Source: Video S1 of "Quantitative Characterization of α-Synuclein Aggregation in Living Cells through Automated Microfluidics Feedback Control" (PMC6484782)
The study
The authors use budding yeast (Saccharomyces cerevisiae) carrying several copies of human α-synuclein fused to GFP under a galactose-inducible promoter. A computer measures fluorescence and switches the medium between galactose (GAL, expression on) and glucose (GLC, off) to hold the population average at a chosen level.

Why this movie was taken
It is a control run with the wild-type α-synuclein strain, with targets of 4, 8 and 12 normalized units (n.u.), 500 min each. Cells grow as a monolayer in a microfluidic chamber, 40× objective, one image every 5 min; printed clock −10 to 1500 min. Right: phase contrast (top) and α-synuclein-GFP (bottom, greyscale). Left: plot of GFP normalized to a constitutive mCherry not shown (orange line, apparently the population mean; shading, apparently SD; pale steps, targets; red line near 13 n.u., a fixed level marked by the authors); below it, the GAL/GLC input. No scale bar.

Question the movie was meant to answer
How do the level and the distribution within cells of α-synuclein-GFP behave as the target is raised?

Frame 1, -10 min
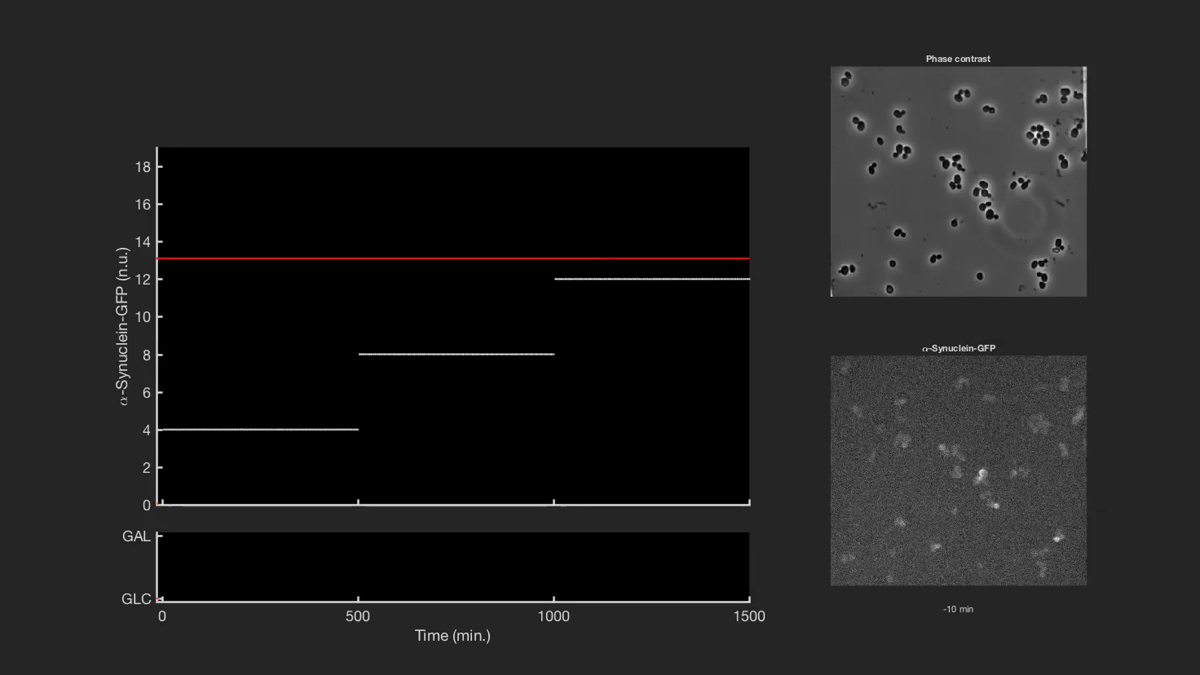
These budding yeast carry human α-synuclein-GFP under galactose control. In yeast generally, galactose acts through Gal3 to relieve Gal80's inhibition of Gal4, so transcription starts. Glucose represses the pathway, partly through Mig1, and the existing protein is then lost by degradation and by dilution as cells grow and divide. The controller can therefore push synthesis up directly, but it must wait for the cells to bring the level down.

In other yeast work, wild-type α-synuclein binds acidic phospholipids through its N-terminal helix and rides secretory vesicles to the plasma membrane. At higher dose it gathers into cytoplasmic foci with clustered vesicles, and ER-to-Golgi traffic suffers. Stepping the target through 4, 8 and 12 n.u. asks where along that path the cells move; the fixed line near 13 may mark a foci-related threshold, though that is my guess.

Right now expression looks close to basal. The input marker sits at glucose and no mean is plotted yet. The founders are sparse singles, mother-bud pairs and small clusters, so they have been dividing and have room to grow. Most give only a faint, diffuse signal barely above camera noise, with no resolvable rim or foci. The few brighter cells may carry leftover α-synuclein-GFP, or may be autofluorescent, perhaps dying, cells.

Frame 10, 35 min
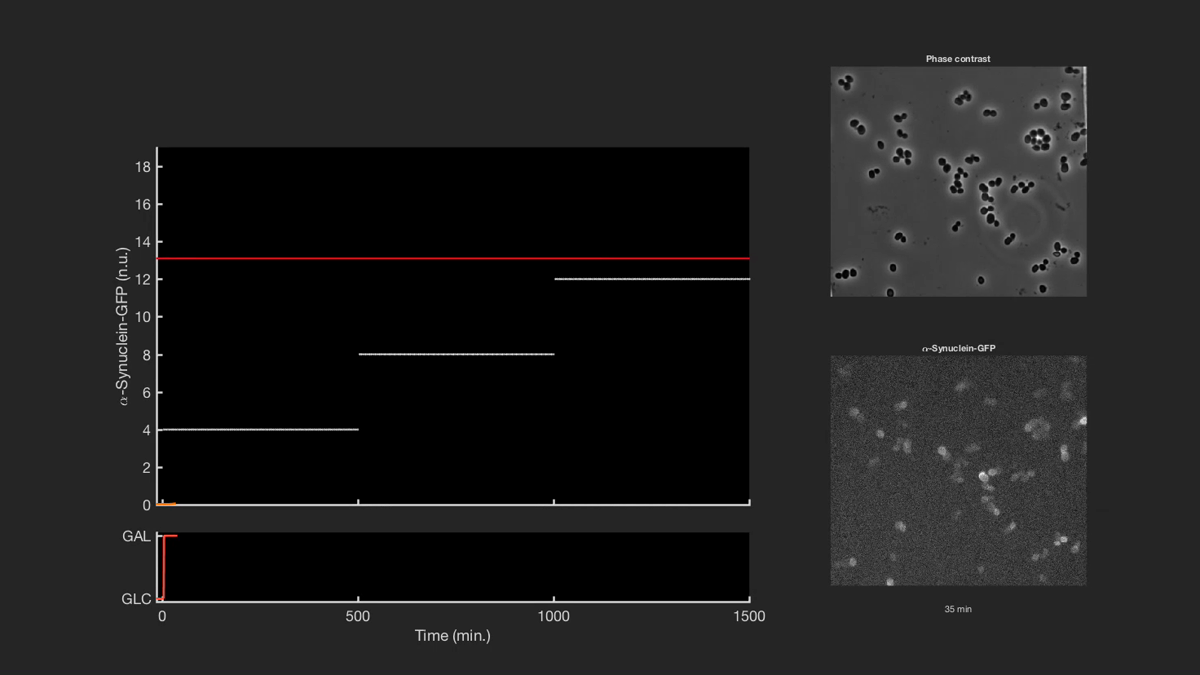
The cells are now in the lag between galactose arrival and measurable α-synuclein. The mean is far below 4 n.u., so the controller switched the medium to galactose just after time zero and has kept it there. After about 30 min the plotted mean still lies almost at zero. The GFP image suggests that induction is starting: from about 20 min many cells stand out more clearly from the background, some much more than others, although display rescaling may add to this.

Such a delay is expected if the cells come from glucose. In yeast generally, Mig1 repression must lift and Gal3 and the Gal2 permease must build up before Gal4 works fully, and GFP must also mature. Differences in these components probably explain the uneven start.

The signal remains diffuse, without a resolvable rim or foci. Colonies have grown little, and one pair shifted position late, so changes in local cell number are not all divisions.

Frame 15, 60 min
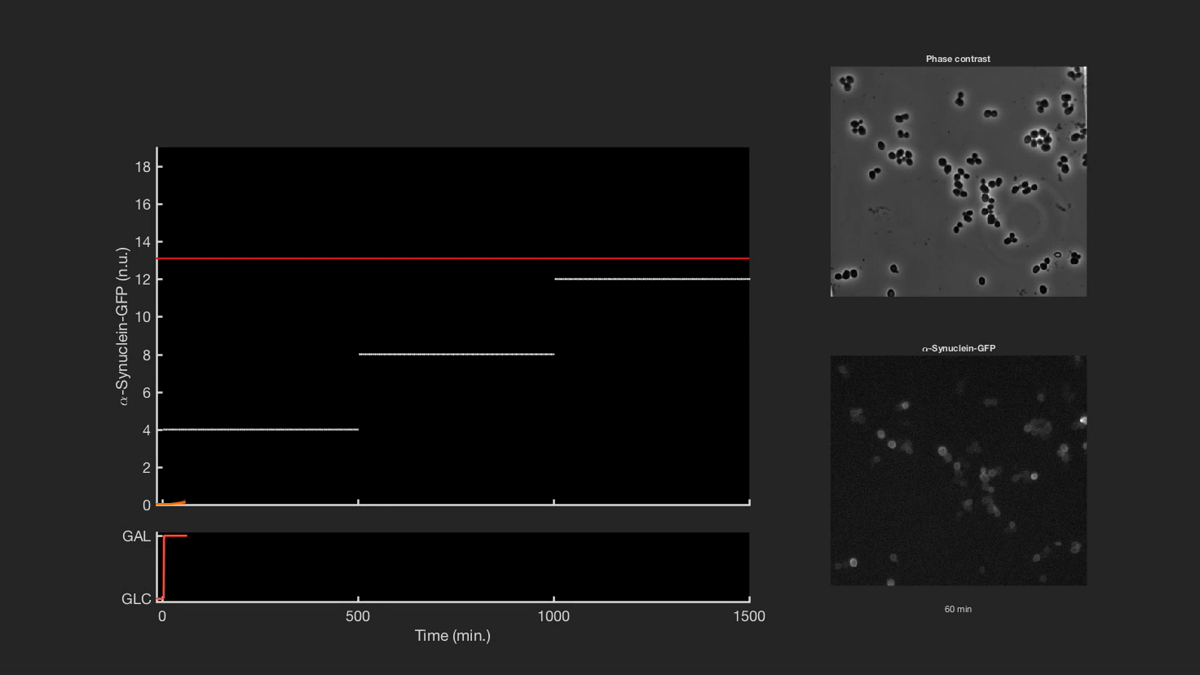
The α-synuclein promoter is now clearly on, and the cells are leaving the lag. With galactose held throughout, the plotted mean lifts just off zero, and its shading widens to about 0.2 n.u., still far below 4. This is consistent with Gal4-driven transcription having begun earlier, with mature GFP only now accumulating.

Induction is uneven: a handful of cells pull ahead while many neighbours stay faint, so cells probably differ in when they cross the GAL switch or in functional gene copies. The background darkens as the display rescales, so relative brightness is the safer guide. The brightest cell in the central cluster at 35 min no longer leads, which fits leftover protein or autofluorescence rather than early induction.

Some of the brighter cells hint at a peripheral rim, as expected if α-synuclein binds the plasma membrane, but resolution is marginal; foci are not evident.

Growth is modest. Cells appeared abruptly beside one lower pair, probably by drift, and a pale, ring-like cell near the right edge may be dead.

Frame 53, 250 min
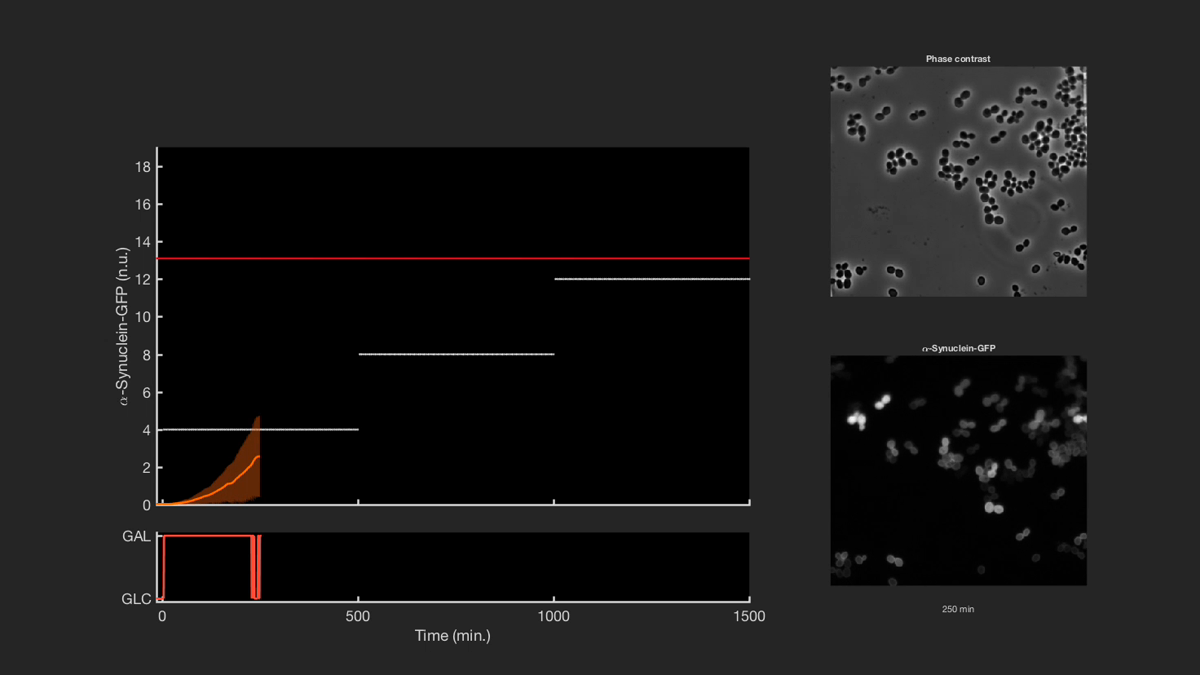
The GAL promoter has moved from lag into strong induction, and α-synuclein-GFP is accumulating faster with time: the mean takes until about 155 min to reach 1 n.u., then climbs to about 2.6 by 250 min. Acceleration fits positive feedback through Gal3 and Gal2, probably with more cells joining. From about 225 min the medium alternates between glucose and galactose although 4 n.u. has not been reached, so the controller probably anticipates further rise from existing mRNA and maturing GFP. The last points flatten, too briefly to show repression.

The SD grows with the mean, to about 80% of it. Mother-bud pairs often match in brightness, with two small groups far above the rest, so inherited differences such as copy number or GAL state now seem likelier than onset timing alone.

Several moderate cells show a brighter periphery, consistent with membrane binding; foci are not resolved. Colonies keep budding and crowd near one edge, so α-synuclein is not visibly halting growth.

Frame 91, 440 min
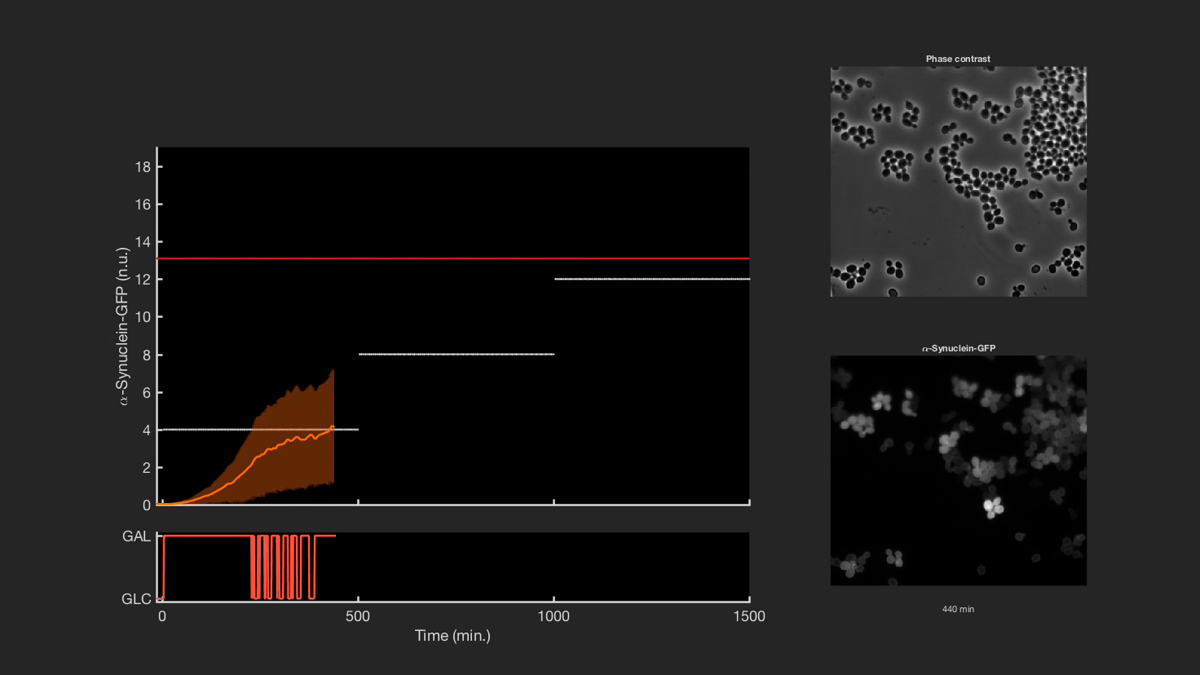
The cells move from accelerating induction to a controlled near-balance, then begin to climb again. The mean slows soon after the glucose pulses begin and ripples around 3.5-3.7 n.u. from about 340 to 400 min. Under galactose held since about 390 min it reaches about 4.1 by 440 min, so synthesis is outpacing loss once more. The sustained slowing supports intermittent repression. The dips are shallow, probably because each pulse is short compared with protein loss, and existing mRNA and maturing GFP keep adding signal.

Dilution is plausibly the main loss: several isolated pairs have become groups of about four, roughly one doubling in 190 min, and the crowded colony is now a dense patch. Growth is not universal. Two lone cells stay unbudded throughout, yet they are among the dimmest, so high α-synuclein does not explain their arrest. In one of them the edge is up to about 40% brighter than the centre, a clear rim that fits membrane-bound protein.

The SD widens to about 3 n.u. but falls slightly relative to the mean. The two brightest groups no longer dominate, whereas the lower central pair's descendants remain bright together. Expression is therefore partly heritable but not fixed by copy number alone. Foci remain unresolved.

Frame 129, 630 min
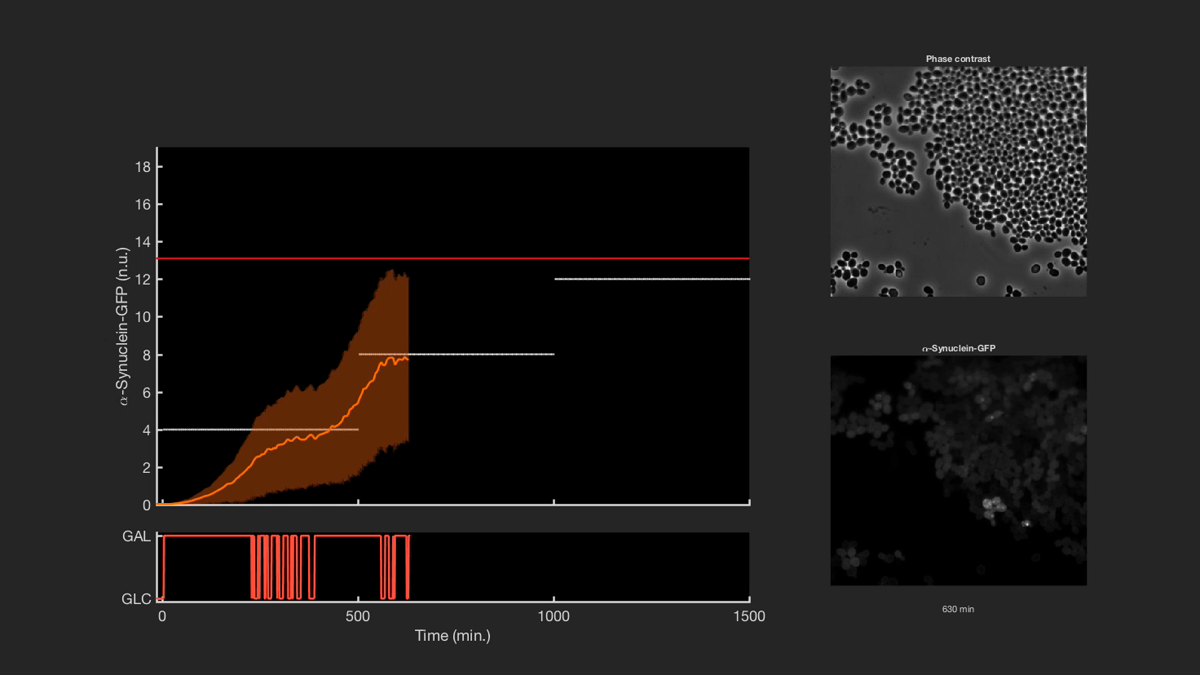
The cells have gone through a second, faster induction, and the mean now holds just below 8 n.u. Galactose stays on from about 390 to 560 min, and the mean reaches about 5.5 before the target changes at 500 min, so the controller probably anticipates the step. There is no new long lag, as expected if Gal3 and Gal2 persisted through the short glucose pulses. Renewed pulses then flatten the rise, with dilution by continuing growth probably offsetting synthesis as the colonies merge into a dense sheet.

The SD widens to about 4.5 n.u. but falls to nearly 55% of the mean, probably because low expressers are catching up.

The first credible α-synuclein foci appear during this rise, in the bright lower-central group. One of its four cells gains a compact point by about 480 min, when the population mean is only about 5 n.u., but these cells are far above the mean. A sister that breaks away at about 505 min and joins the advancing sheet shows points by about 540 min. By 630 min all of this lineage looks spotted and a few other spots are scattered in the sheet. Most cells remain diffuse or faintly rimmed.

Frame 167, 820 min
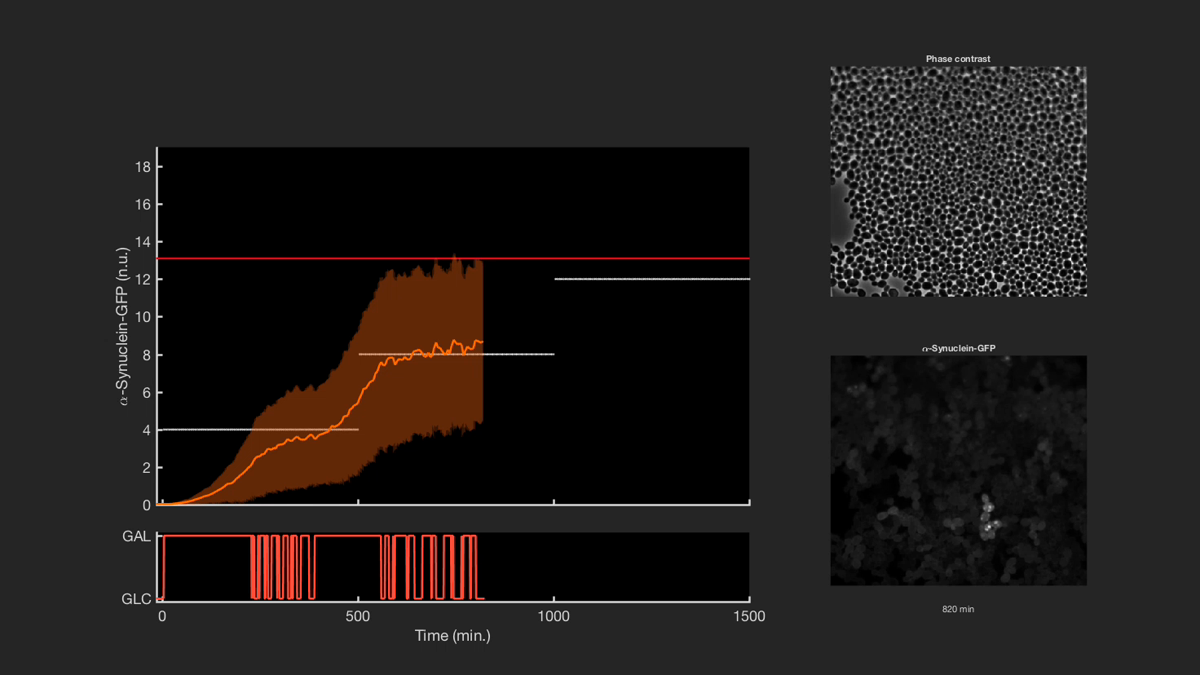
The cells now sit near a dynamic steady state, with pulsed α-synuclein synthesis roughly balancing loss. The mean crosses 8 n.u. and ripples between about 8 and 8.7, slightly above target, while galactose and glucose alternate every 35-40 min or so. Glucose stops new transcription, and the mean turns down within about 5-10 min of each switch, so existing mRNA and maturing GFP carry it only briefly. Slow dilution probably keeps each dip small.

Growth continues at this dose: cells advance over the open ground until the sheet nearly fills the view, though some may be pushed in from outside. Wild-type α-synuclein is therefore not visibly arresting the population.

The SD stays near 4.3 n.u., about half the mean, as the low side rises slightly. Its upper edge just touches the 13 line, so only a minority probably exceeds it. Likewise, compact foci remain most evident in the bright lower-central group, which stays small within the expanding sheet. Slower division there is possible, but so is dimming of its descendants. Most cells still look diffuse.

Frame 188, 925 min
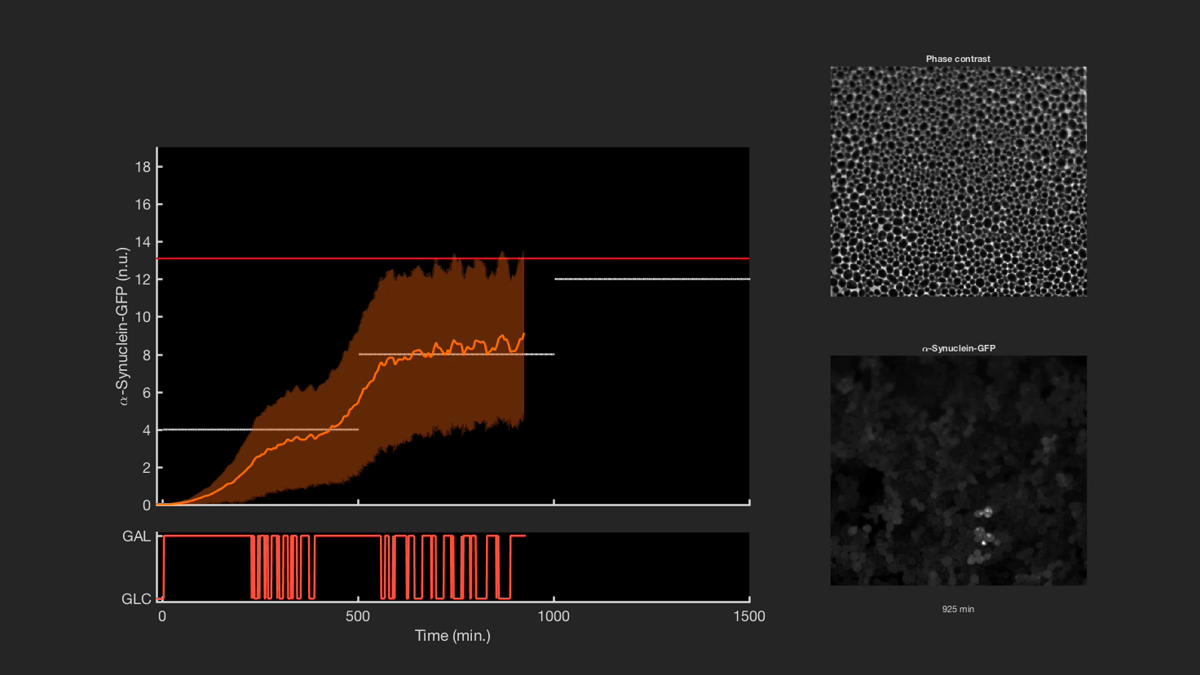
The cells are still cycling around the second plateau, but the swings are larger and a third induction may be starting. The mean falls from about 8.7 to 8.1 n.u., rises to 9.0, drops to 8.2 and is back near 9.0. It still turns within about 10 min of each medium switch. The drop of roughly 9% in about 26 min matches dilution: the packed sheet itself expands at a rate equivalent to one doubling in about 195 min near this time, which would remove about 9%. Little active degradation is needed, though carbon-source effects on the mCherry reference could contribute.

Galactose has stayed on since about 890 min despite the mean exceeding 8, probably because the controller anticipates the step to 12; the lead resembles that before 500 min.

The SD, about 4.5 n.u., now crosses 13 on peaks. The cells have filled the remaining gaps. The bright lower-central group has split into neighbouring clusters that retain foci, while a contiguous patch of cells near one edge stays almost dark, which supports inherited differences in expression.

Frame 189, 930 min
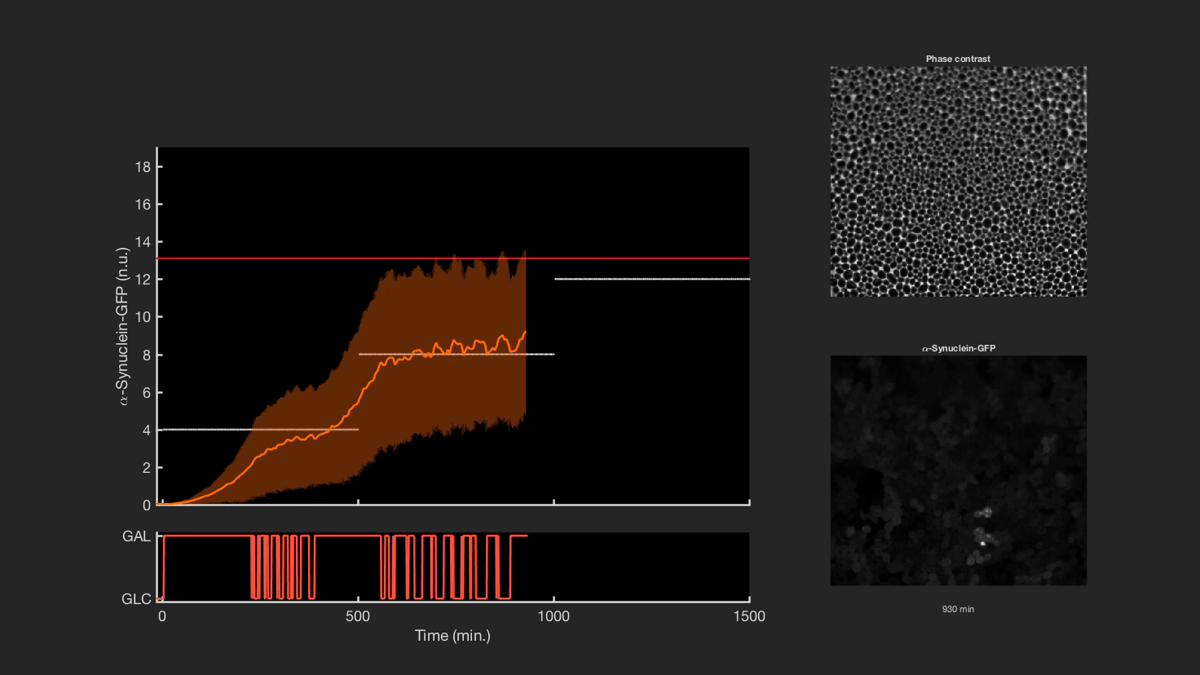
The cells are still accumulating α-synuclein under the galactose that came on near 890 min: over these 5 min the mean edges from about 9.0 to 9.2 n.u. This is slightly above the earlier 9.0 peak, which favours a third induction, although one more point cannot exclude another ripple. Synthesis is probably only modestly outpacing dilution by growth.

Most cells look dimmer by about a third while the measured mean rises, so this is display rescaling rather than loss of α-synuclein-GFP. The scale follows one compact spot in the lower-central clusters. That spot is again about 20 times brighter than the typical cell, as it was from 885 to 920 min; only at 925 min did it dip, to about 14 times. It most likely slipped briefly out of focus and back, so its relative brightening here is not growth of the focus.

The same clusters keep their foci and the dark patch stays dark. No division can be followed with confidence in the packed sheet.

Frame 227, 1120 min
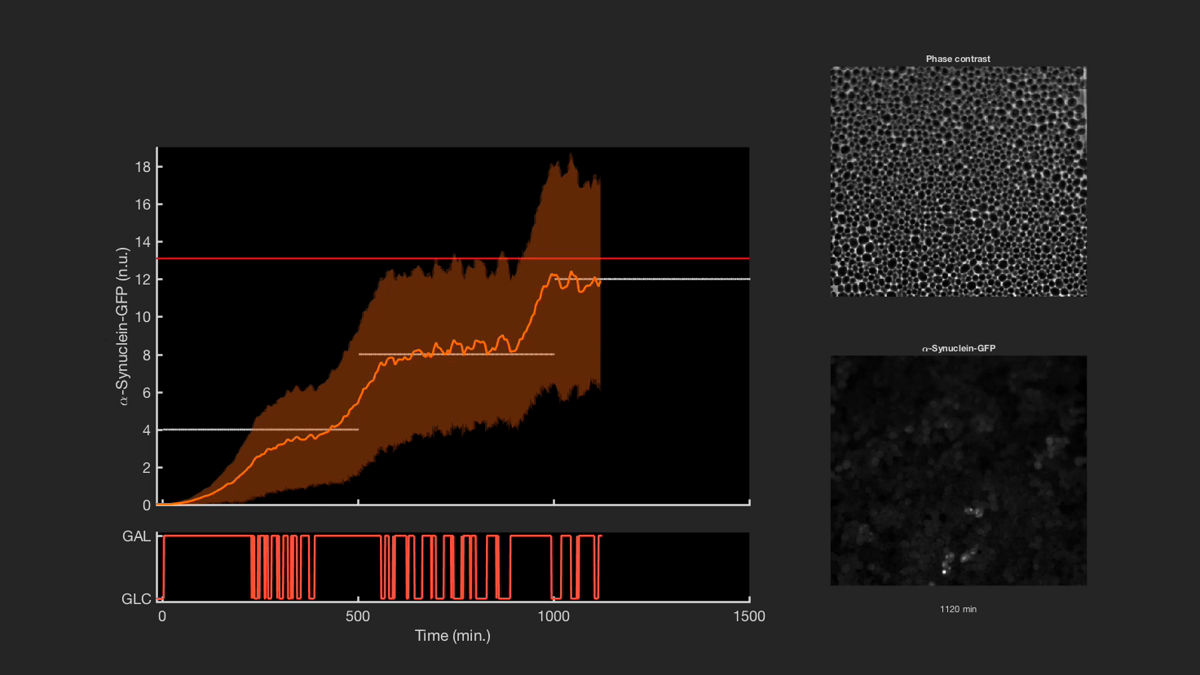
The cells completed a third induction, confirming that the rise near 930 min was not just another ripple, and now cycle around the highest target. Under sustained galactose the mean climbs from about 9 to 12.2 n.u. by 995 min, without a new lag, as expected if the GAL system stayed primed. Alternating media then hold it between about 11.3 and 12.4.

Growth in the packed sheet appears to be slowing: its in-plane expansion falls from about one doubling in 240 min during the climb to about one in 330-380 min on the plateau. Crowding and the α-synuclein load are both possible causes, and cells leaving the plane would be missed. The glucose falls, 6-8% in about 20 min, now exceed the roughly 4% that such dilution predicts, so some degradation or a shifting mCherry reference may add to it. The bright clusters shift and separate, and the dark patch loses its clear outline, probably because cells push one another along.

The SD reaches about 6 n.u. but remains roughly half the mean, so variation scales with expression. Its upper edge is far above 13, yet resolved foci stay largely confined to the few brightest clusters, with only a few elsewhere and a brighter group emerging near one edge. This weakens my guess that 13 is a sharp foci threshold for wild-type α-synuclein, although small foci could be missed.

